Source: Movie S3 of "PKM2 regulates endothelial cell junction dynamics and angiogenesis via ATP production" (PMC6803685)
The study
The authors silence PKM2 or inhibit it with the drug shikonin, in cultured human umbilical vein endothelial cells (HUVECs) and in the mouse retina, and examine cell junctions, cell migration and vessel sprouting.

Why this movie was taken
It is the vehicle-treated control for a companion movie of shikonin-treated cells. A confluent HUVEC monolayer was serum-starved for 3 h and scratched with a plastic pipette tip, then given medium with 5% serum. Phase contrast, no fluorescent marker; single panel. At the start the monolayer is on the left and the scratched, cell-free area on the right. One image every 20 min for 16 h (49 frames). The printed clock says "min", but the legend gives it as hh:mm, so 16:00 is 16 hours. The printed scale bar is 50 µm (the legend says 100 µm).

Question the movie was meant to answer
How do vehicle-treated endothelial cells at and behind the edge of a scratch behave over 16 h, in direction of movement and in relation to their neighbours?

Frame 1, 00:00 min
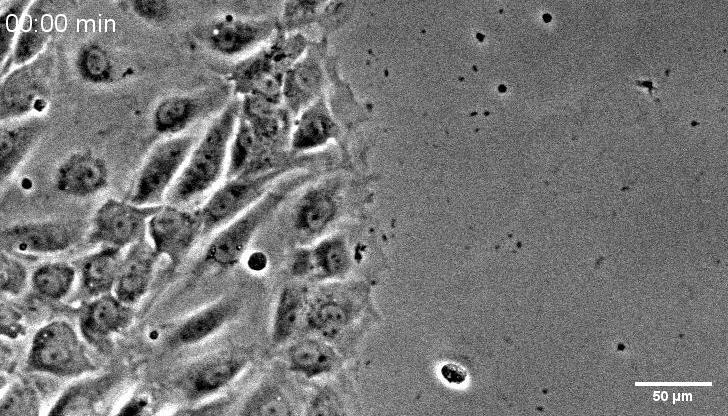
This is a sheet of human umbilical vein endothelial cells, the cells that line vessels. In a resting monolayer, VE-cadherin junctions tied to actin hold neighbours together, and crowding limits protrusion. A scratch takes neighbours away from one side of the sheet. In other endothelial studies, edge cells then polarise: Rac-driven actin assembly pushes a lamellipodium into the gap, new integrin adhesions grip the substrate, and myosin pulls the body forward, while pull through the junctions recruits cells behind. Serum returned after starvation should supply growth and motility signals. As the vehicle control, this movie sets how directed that advance is, and how well neighbours stay together, when PKM2 is not inhibited.

At the start, the sheet ends abruptly at a ragged front and the gap is essentially empty, apart from debris and one compact, phase-bright cell, probably detached by the scratch. Front cells already extend thin, pale margins beyond their nuclei, so they are either still attached and spread after wounding or beginning to protrude; one frame cannot tell. Behind them, broad, flat cells lie among tightly packed spindle cells with bright borders, where thicker cell edges abut. These spindles run obliquely, so the interior shows no common alignment toward the wound yet. Phase contrast shows cell contacts, but not junction proteins.

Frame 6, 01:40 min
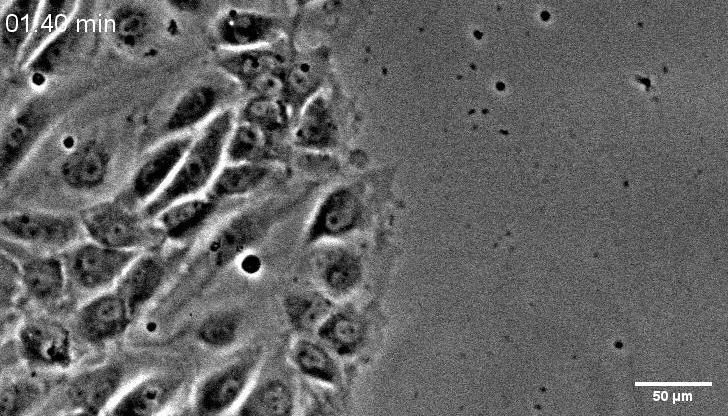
The front cells have begun to migrate, but the advance is still local and modest. In the middle of the front, a thin margin now reaches roughly 15 µm farther into the gap, and the nucleus of the cell behind it has moved forward by a similar distance. This favours active protrusion there over the alternative left open earlier, a margin merely still spread after wounding. The cell body is keeping up, so adhesion and myosin-driven traction are probably already coupled to Rac-driven actin assembly. Elsewhere the edge has moved less.

Some front cells now have sharper, brighter borders, consistent with contracting or thickening, but they remain beside their neighbours and none breaks away. Behind them, the spindle cells still lie obliquely; one isolated spindle flattens to an oval, so shape changes extend inward without a clear turn toward the wound.

The compact bright cell shifted about 100 µm in 20 min and then left the field, far too fast for crawling, supporting its being detached.

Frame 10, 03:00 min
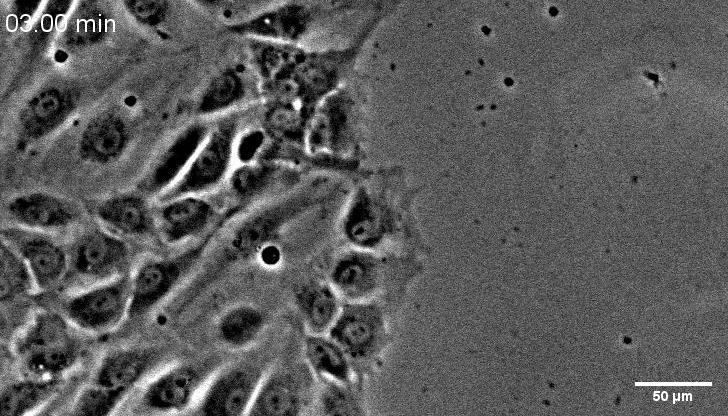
The front is advancing by protrusion in more than one place, with neighbours still joined. After correction for a small field drift, the middle margin gains about 10 µm and the nucleus behind it a similar distance, so traction still carries the cell body along. Nearer the upper end, a second-row cell shifts about 20 µm forward as a broad, thin lamella fills the notch beside it, while a narrow process wedges between front cells to the edge. Cells behind therefore probably contribute too, rather than just being towed. The lower front cells barely advance.

Farther back, two broad, flat cells glide about 15–25 µm along the sheet's oblique axis, only partly toward the wound, and one spindle spreads into a polygon. Cells there are moving and remodelling contacts, but local alignment seems to steer them more than the free edge.

One cell just behind the front condenses into a dense, bright-rimmed oval; retraction, death or early mitotic rounding could explain it.

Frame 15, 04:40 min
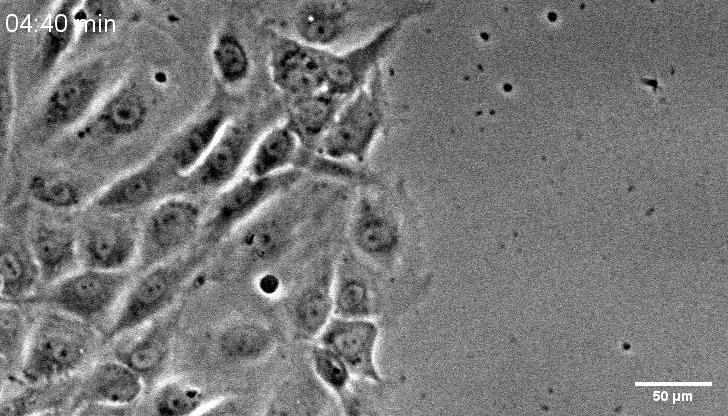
The front is now advancing unevenly, with the upper part moving forward while the lower part pulls back. Near the upper end, cells in the front cluster shift about 15–20 µm toward the gap, and an edge cell sharpens into a tapered process. In the middle, the nucleus moves about 8 µm while the lamella gains little, so the body is probably catching up with its earlier protrusion. One lower front cell loses its thin margin, leaving a bright, inward-curving edge strung between pointed corners. Probably actomyosin tension there outweighs Rac-driven protrusion while corner adhesions hold. Neighbours still remain joined.

The condensed cell behind the front respread into a spindle within about 40 min, condensed again at 04:20 and showed its nucleus again 20 min later, staying single and moving toward the wound. That argues against death or mitosis and favours repeated contraction in a crowded spot.

Farther back, two broad cells glide another 13–23 µm obliquely as a pair, and a triangular neighbour elongates alongside them, supporting guidance by local alignment.

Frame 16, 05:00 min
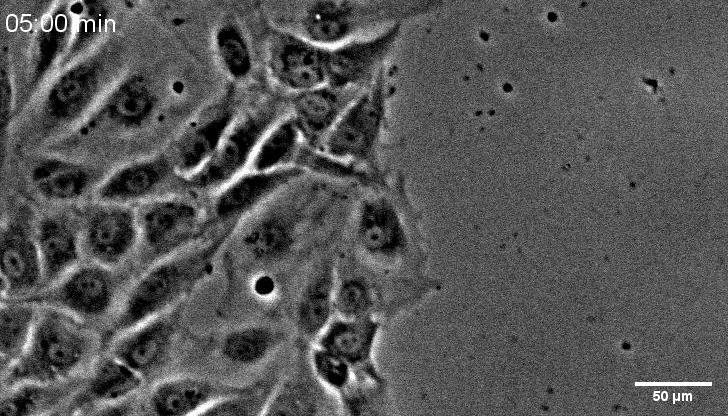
The middle of the front is protruding again: its thin lamella draws out into a point about 7 µm farther into the gap, while the nearest nuclei hardly advance. At 04:40 the body was catching up, so protrusion and body movement here seem to alternate, probably as new actin-driven extension waits for adhesion and traction. The lower front cell keeps its bright, inward-curved edge and anchored corners, consistent with sustained actomyosin tension. It stays beside its neighbours.

Behind the front, a smooth, thin-rimmed space roughly 20 × 35 µm now shows between a flat, broad cell and the spindle beside it. Thin overlapping margins have probably begun to part there.

Farther back, the two broad cells still glide obliquely, about 5–10 µm. Beside them, two spindles slide past each other as the forward one gains roughly 8 µm, and the bright seam between them breaks midway. Their edges have probably flattened or overlapped there, so contacts remodel without the cells separating; junction proteins remain unseen. The general darkening is probably a focus or contrast change, not cell condensation.

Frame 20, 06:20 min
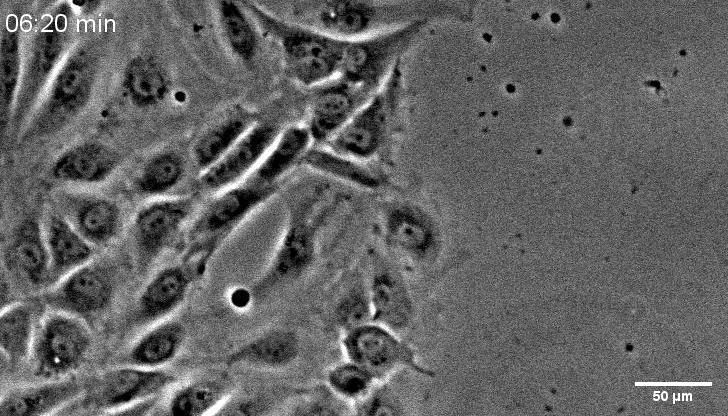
The middle and lower front has switched to body advance, and the small space behind it has become a hole in the sheet. The middle edge nucleus moves about 17 µm into the gap and two cells below it about 20 µm, while the earlier pointed protrusion disappears into a broad, faint margin. Traction has probably caught up with protrusion again. The lower front cell, previously retracting, advances about 14 µm and extends a narrow process, so its contraction was temporary. The cell just behind it instead condenses by 05:40 into a dense, bright-rimmed body that stays attached.

Within the first 20 min a broad cell's trailing margin recoils roughly 25 µm, leaving a bright, curved edge beside its nucleus. The space then enlarges as this cell moves forward and the neighbouring spindle slides about 15 µm back along the oblique axis. Rear adhesions, and any junctions there, probably yielded to myosin tension. Cohesion is therefore incomplete even without shikonin, although both cells keep other contacts; in other HUVEC scratches, small gaps also open occasionally near the front (PMC5738342). Farther back, two followers advance about 15 µm toward the wound, so the forward bias reaches inward, unevenly.

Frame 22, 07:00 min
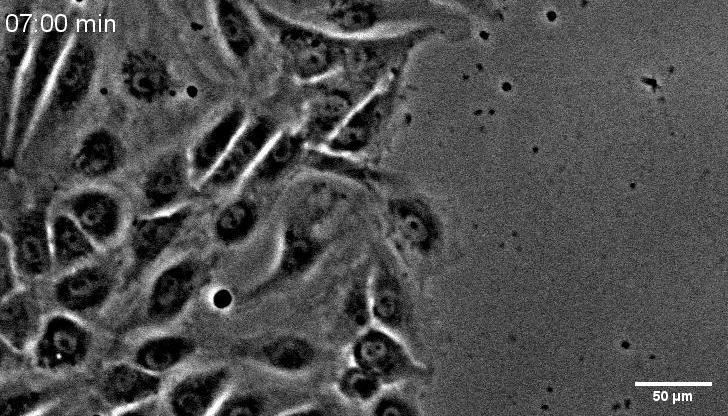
The sheet is starting to repair the gap that opened behind its front, mainly from one side. The spindle that had slid backward reverses: its dark, strand-like tail along the gap disappears, its nucleus moves about 11 µm toward the gap, mostly in the last 20 min, and its sharp border softens as the cell becomes broader. Rear retraction has probably freed it to spread a thin, Rac-driven lamella across the exposed substrate. The broad cell opposite keeps its bright, curved rear edge and extends a rounded margin toward the front instead. The gap appears narrower but is not clearly sealed; restored junctions cannot be judged here.

At the front, the middle edge nucleus gains only about 6 µm and the lower cells little, so the previous body-advance burst has slowed. Two followers move about 11–12 µm forward, so they continue closing up behind it while front neighbours stay together. Sharper cell outlines throughout probably reflect focus rather than widespread contraction.

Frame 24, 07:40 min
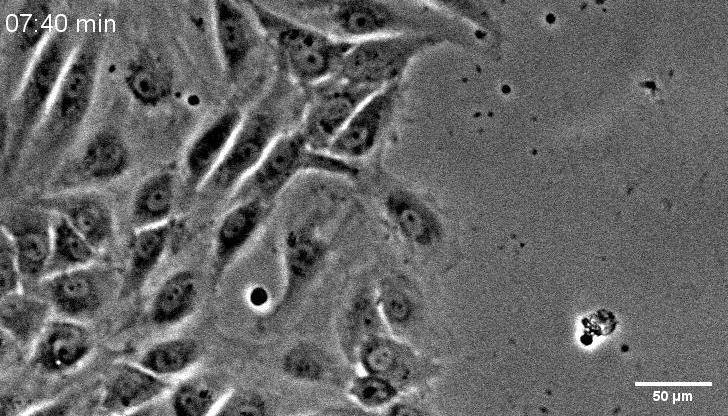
The repair of the gap behind the front has stalled. The spindle bordering it narrows again, drawing out a long tail while its nucleus stays almost in place, and both flanks of the space now have sharp, bright edges. My earlier reading of one-sided repair was therefore premature; the spindle's spreading was transient, and probably contraction and local alignment outweigh protrusion there.

The front is again out of step. The narrow process wedged behind the middle edge cell shortens by about 20 µm to a blunt end, and that edge nucleus makes no forward progress. Meanwhile the uppermost cell extends a tapered process about 20 µm, mostly in the first 20 min, and lower front cells flatten and advance about 3–11 µm, with a follower gaining 10 µm. Farther back, another cell slides roughly 14 µm obliquely rearward, so forward bias remains uneven.

The bright, granular body in the wound was absent at 07:00, so it probably drifted in rather than migrated.

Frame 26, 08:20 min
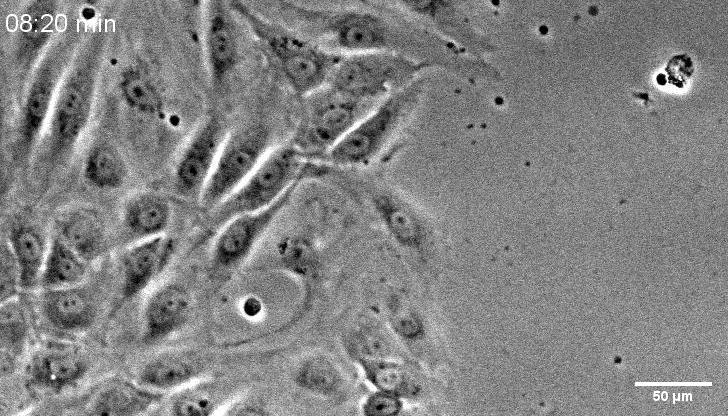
The gap behind the front is changing shape rather than closing: the broad cell's trailing margin pulls about 20 µm toward the wound, mostly in the first 20 min, while the arm of the gap beside the spindle becomes narrower or covered. What remains is a rounded opening with a smooth outline. That shape suggests tension shared along its border, probably from actomyosin, though rear retraction by the broad cell alone could contribute. The edge's bright rim then fades to a thin line, so the margin has probably flattened, a possible start to spreading back.

The lower front is now leading. After drift correction, its clustered nuclei advance together by about 11–12 µm and a follower gains about 14 µm, so neighbours move cohesively here. The middle edge nucleus instead shifts about 6 µm along the front without advancing, and the narrow process behind it keeps shortening. Farther back, most cells move only about 5 µm or less, so the push stays near the edge.

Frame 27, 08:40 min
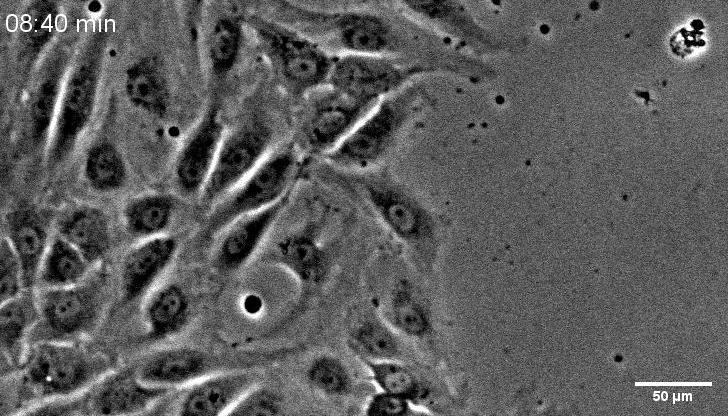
The gap behind the front is now narrowing from the broad cell's side, which supports the earlier hint that its margin had flattened before spreading back. That trailing margin returns roughly 5 µm into the opening while the nucleus barely moves, so the cell is probably extending a thin, actin-driven lamella rather than shifting as a whole. Inward tension along the rim could also contribute. The far border is too faint to tell whether the opening is sealing there.

The lower front keeps advancing, but more slowly: its nuclei gain about 2–5 µm and a follower about 6 µm, so neighbours are still closing up behind the edge. The middle edge nucleus slides another 6 µm along the front without entering the wound.

Farther back, most nuclei move 4 µm or less and the bright contacts persist. The darker cell bodies probably reflect a focus or contrast change, not condensation.

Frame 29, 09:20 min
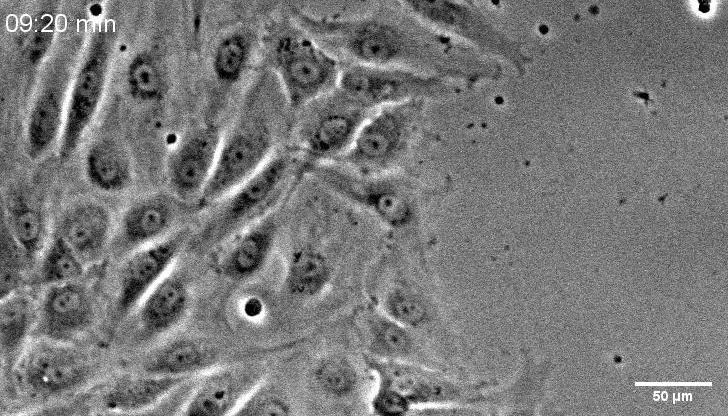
The gap behind the front is now mostly covered, with cells closing in from both sides. The spindle's nucleus moves about 10 µm toward the opening as its outline broadens, while the broad cell's nucleus shifts about 12 µm beside it, mostly parallel to the front, and the smooth rim gives way to a narrow bright crescent. Body movement thus joins the thin spreading seen earlier; whether junctions have re-formed is not visible.

The middle edge cell retreats instead. Its nucleus slides roughly 8 µm back along its own tail, mostly in the last 20 min, and its leading portion shortens, so contraction probably outpaces front adhesion there. Meanwhile, a faint, fan-shaped lamella reaches about 50 µm farther into the wound at the lowest visible front, probably from a cell mostly outside the field. Upper front nuclei gain about 5–9 µm.

Between two upper front cells, the straight bright seam becomes wavy in the last 20 min as they stay together, suggesting lower tension or local pushing along that contact.

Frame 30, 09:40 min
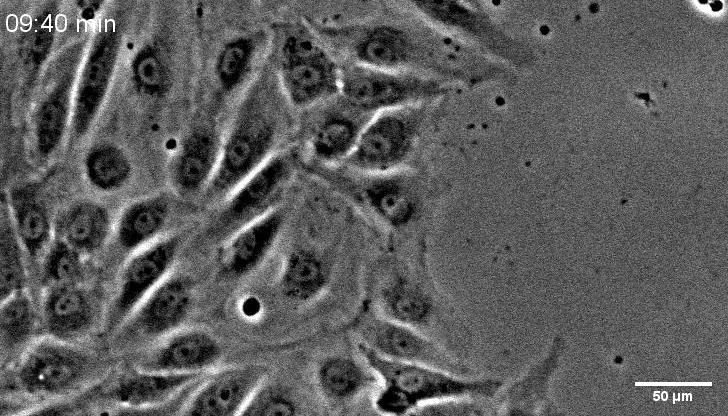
The lower front is moving by protrusion ahead of cell bodies. The faint lamella beyond it sharpens from a fan into a tapered process, its tip reaching roughly 15–20 µm farther into the wound, while the neighbouring edge cell narrows and draws out a dark process up to its base. That cell's nucleus barely advances, so its narrowing probably combines side retraction with Rac-driven extension; whether the two cells form a junction is unclear.

Deep in the sheet, a flat cell's dark perinuclear cytoplasm becomes a nearly closed, rounded ring, and its nucleolus fades while those of its neighbours remain visible. This could be early mitosis, but focus also changed and the cell has not clearly rounded up.

The repaired area behind the front stays largely covered, although the spindle beside it narrows again. Upper front neighbours stay together; their wavy seam smooths into a curve, so the buckling was brief. The middle edge nucleus hardly moves.

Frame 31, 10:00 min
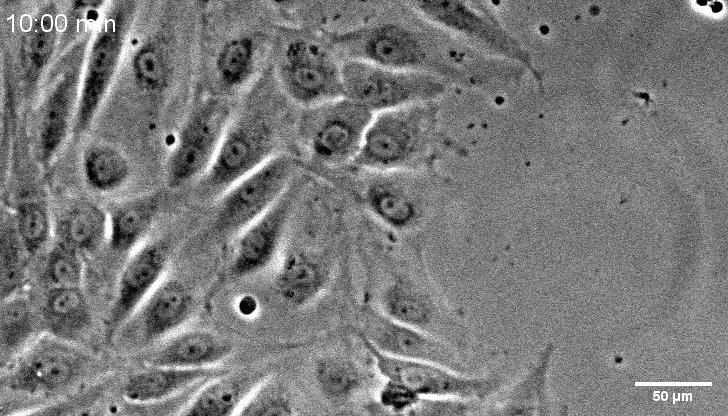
Deep in the sheet, the cells are still pushing against each other rather than moving toward the wound. One interior cell shifts about 9 µm rearward into a neighbour that stays put, and their diffuse contact becomes a short, sharp bright bar; the abutting edges have probably thickened under compression or cortical contraction. A nearby spindle lengthens along the sheet's oblique axis, so local crowding and alignment still seem to guide cells here.

The suspected mitotic cell has not rounded up. Its dark cytoplasmic ring opens into a crescent and small nucleolus-like spots reappear, which weakens the early-mitosis reading.

At the front, the uppermost cell draws out a fine process about 20 µm, while the lower lamella's tip retracts about 7 µm and the adjacent dark process fades, probably flattening. The middle nucleus hardly moves. The upper front seam is jagged again, so its buckling recurs, contrary to my last note; the cells remain together.

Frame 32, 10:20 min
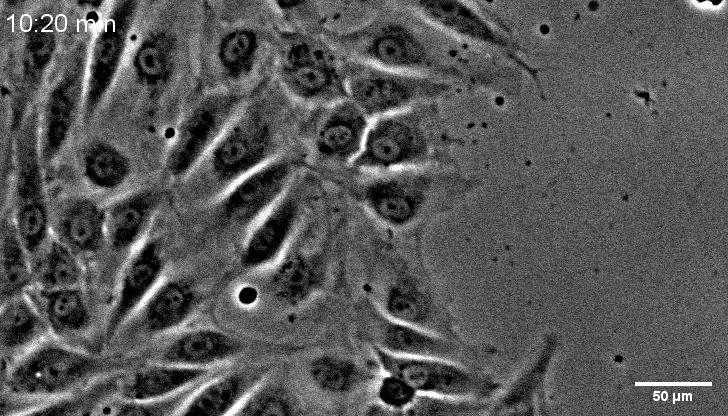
The front is protruding again where it had paused. The middle edge cell's nucleus barely advances, but its perinuclear body broadens and a faint, pointed margin appears beyond its earlier edge. This is consistent with renewed Rac-driven extension before traction moves the body. The lower lamella, which had just retracted, sends its narrowed tip about 6 µm outward, so this process is extending and withdrawing in cycles.

In the upper front, one cell of the buckled pair becomes more compact, and their jagged seam simplifies into a kinked line. Cortical contraction may be pulling the contact taut; the pair stays joined.

Behind the front, the spindle beside the repaired opening slims and its nucleus shifts about 7 µm toward the wound, yet the area stays covered and the broad cell's bright crescent fades. Deeper in, the short bright bar thins while both neighbours hold position, so any compression there was brief. The suspected mitotic cell stays flat with nucleolus-like spots, further weakening that reading. The general darkening again fits a focus or contrast change.

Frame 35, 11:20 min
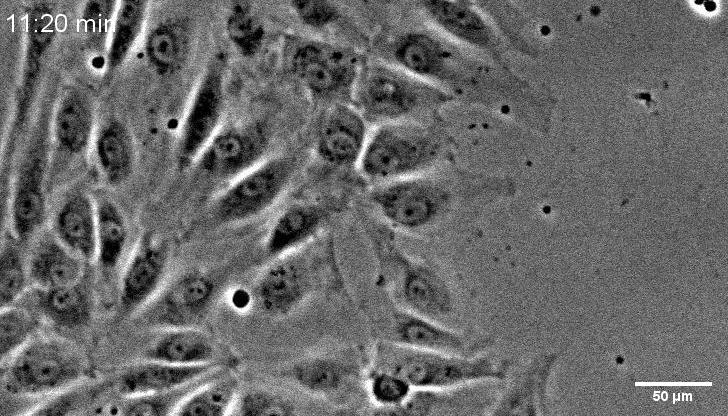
The front is advancing at several points while other edge cells hold position, and the sheet is parting again behind it. The middle edge cell follows its renewed protrusion with body movement: its nucleus gains about 9 µm while a faint process reaches roughly 20 µm farther. An upper front cell advances about 15 µm, and the uppermost fine process gives way to a broad, faint fan, consistent with Rac-driven assembly spreading along the margin. The buckled upper pair stays level with its old position, and the lower lamella withdraws by about 15 µm.

Just behind the edge, a thin-rimmed, lens-shaped space appears by 10:40 and widens as front cells move forward and a granular follower slips about 9 µm back. This follower is the broad cell that bordered the first gap, and the new space lies on its wound side, so this is a second break, not a reopening of the first. Opposing traction has probably pulled thin overlaps or junctions apart there. A nearby spindle moves about 15 µm toward the wound, but the space remains open.

Deeper in, one cell moves about 12 µm rearward against its neighbour, and their bright seam roughly doubles in length. Crowding there was therefore not brief, as I had suggested.

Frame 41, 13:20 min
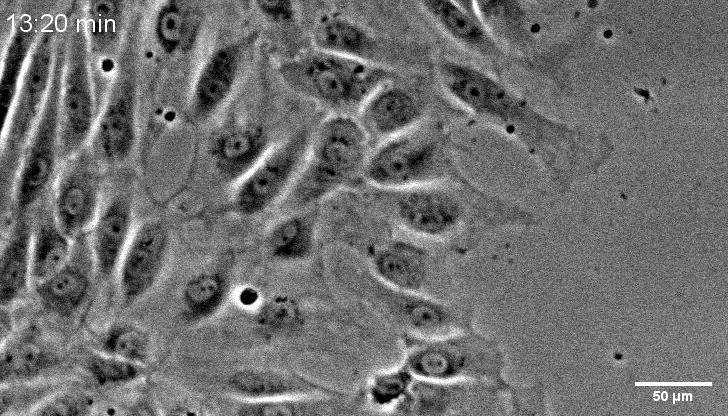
An upper edge cell now leads the front. Its nucleus moves about 45 µm obliquely into the wound and its broad lamella gains a similar distance, with little movement in the first 20 min. Protrusion and traction are therefore working together here, not alternating. A thin-rimmed bay of wound lies between its flank and the middle front, nearly enclosed around 12:40 as the leader's lamella approaches the middle cell's process. The cell just behind the leader becomes compact without following, so the leader is partly outrunning its neighbours. The middle edge nucleus gains about 15 µm, but the edge cell below it slides about 15 µm back, and the lower lamella retracts toward the field margin.

Deep in the sheet, an oval opening appears after about an hour and widens to roughly 35 × 55 µm, beside spindles that lengthen into a parallel bundle. Lower down, two adjoining interior cells travel about 30 µm rearward together. Opposing traction has probably pulled contacts apart, so parting is not confined to the front. The earlier lens-shaped space first widens, then is crossed by faint margins, probably thin lamellae; sealing is unclear.

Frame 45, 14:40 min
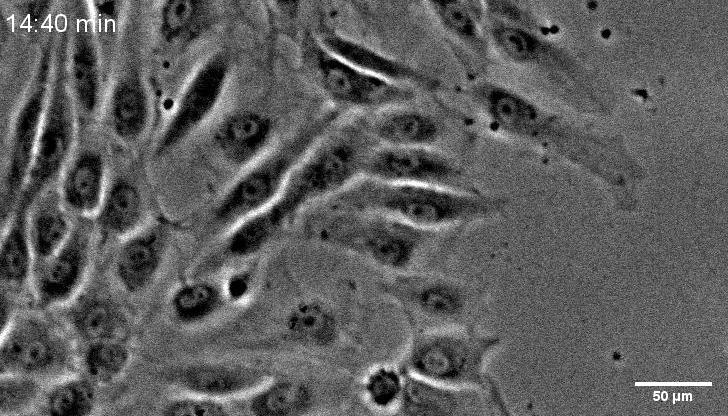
The leading cell is gaining company, which softens my view that it was outrunning its neighbours. Its nucleus and narrowing lamella advance about 25 µm. A second front cell, whose nucleus comes into view beside it at about 14:00, keeps pace over the last 40 min, each gaining roughly 13 µm. A cell behind stretches into a spindle whose tip reaches the leader's rear around 14:20. Junctional pull or contact guidance could recruit them; junctions themselves are not visible. The thin-rimmed bay below them opens into the wound.

The middle front cells mostly lengthen into a parallel, wound-pointing stack with little nuclear advance, so polarity is coordinated without equal speed. The lower edge cell retracts to an inward-curved margin with anchored corners, consistent with actomyosin tension, while a granular follower moves about 20 µm forward after 13:40.

Just behind, a triangular cell slides about 20 µm rearward, lengthening against its neighbour along a bright seam, so local alignment still competes with wound direction. The deep opening persists, its wound-facing border now indistinct.

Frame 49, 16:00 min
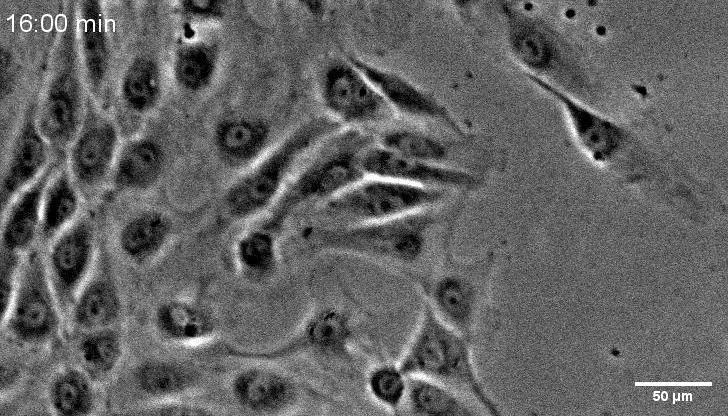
The leader has partly broken free of the sheet, so my note that it was gaining company held only briefly. Its nucleus advances about 9 µm by 15:00, then roughly 16–21 µm every 20 min as its rear narrows to a thin tail. Rear adhesions probably yielded to myosin tension, releasing a cell whose lamella was already pulling. The tail still runs along the uppermost cell, which gains only about 12 µm; the spindle that had reached its rear advances too but is left behind.

The middle stack stays joined out of step: one cell's tip extends while its neighbour's nucleus slips back about 20 µm. Behind it, a spindle contracts into a compact oval and a rounded opening appears nearby, so the sheet is still parting at 16 h. The lower cell that condensed around 05:40 is still dense and attached, with its nucleus visible, which fits lasting contraction better than fragmentation by death.

Deeper in, the earlier opening looks largely covered, while two neighbours travel about 15–28 µm, mostly parallel to the wound. Vehicle-treated cells therefore invade the wound, but with uneven direction and incomplete cohesion.

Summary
An endothelial sheet closes a wound when edge cells extend Rac-driven lamellipodia, grip the substrate and pull their bodies and joined neighbours forward; that machinery is known from other work (PMC5738342), since phase contrast shows only shape and movement. Here the front protruded locally by 01:40. Protrusion and body advance then often alternated (04:40–06:20), with some edge cells retracting for hours before advancing. A space showed behind the front by 05:00 and became a hole from 05:20. That gap was mostly covered by 09:20, but a second space opened by 10:40 on the wound side of the same broad cell, and a third deeper in by about 12:20. After 11:20 an upper edge cell coupled protrusion with body movement, led into the wound, and had partly broken away by 16:00. The middle front gained only roughly 75 µm in 16 h, while wound-pointing spindles formed a stack there. Interior cells slid along local alignment, some rearward. The wound therefore stayed open, and advance came from uneven traction and repeatedly remodelled contacts.

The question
Vehicle-treated edge cells moved into the wound overall, but unevenly, with pauses and retractions (05:00, 08:40, 10:20). Some followers advanced with them, whereas cells farther back mostly followed their neighbours' alignment, sometimes rearward or parallel to the wound. Most neighbours stayed side by side, yet contacts parted (05:20, 10:40, 12:20), some spaces were later covered, and a leader partly escaped (16:00). Such behaviour is not peculiar to this field: the study's control-siRNA movie also shows an opening behind its front at 05:20 and a nearly detached leader at 16:00, and in another HUVEC scratch some cells moved backwards for a time and small gaps opened between leaders, though those closed quickly (PMC5738342). The movie answers the question partly: movement and visible contact are clear, but only one field is shown, much of the deeper monolayer lies outside it, and junction proteins are unseen. The companion shikonin field also advances into its wound, so advance alone does not show an effect of PKM2 inhibition; direction and cohesion need replicate tracking.

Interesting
First, openings form and are covered inside the untreated sheet (05:20–09:20, then 10:40 and 12:20), some lasting hours. Opposing traction may exceed junction strength, with lamellae repairing the breaks. I am confident of the openings, but less so of rupture or resealing. VE-cadherin and actin imaging with traction-force microscopy would test this.

Second, orientation splits between front and interior by about 11:20: middle-front cells lie within about 10° of the wound direction, while the deepest visible cells steepen from about 45° to about 75° from it, nearly parallel with the edge. Crowding or tension may set the interior axis. My confidence is moderate, from one field. Orientation maps at different densities, with and without a scratch, would test it.

Third, the escaping cell speeds up as its rear thins to a tail along a neighbour (15:00–16:00). Delayed rear adhesion release may limit leader speed. The acceleration is clear, but the cause is a guess. Paxillin and VE-cadherin imaging, with local inhibition of ROCK or laser cutting of the tail, would separate substrate release from junction release.

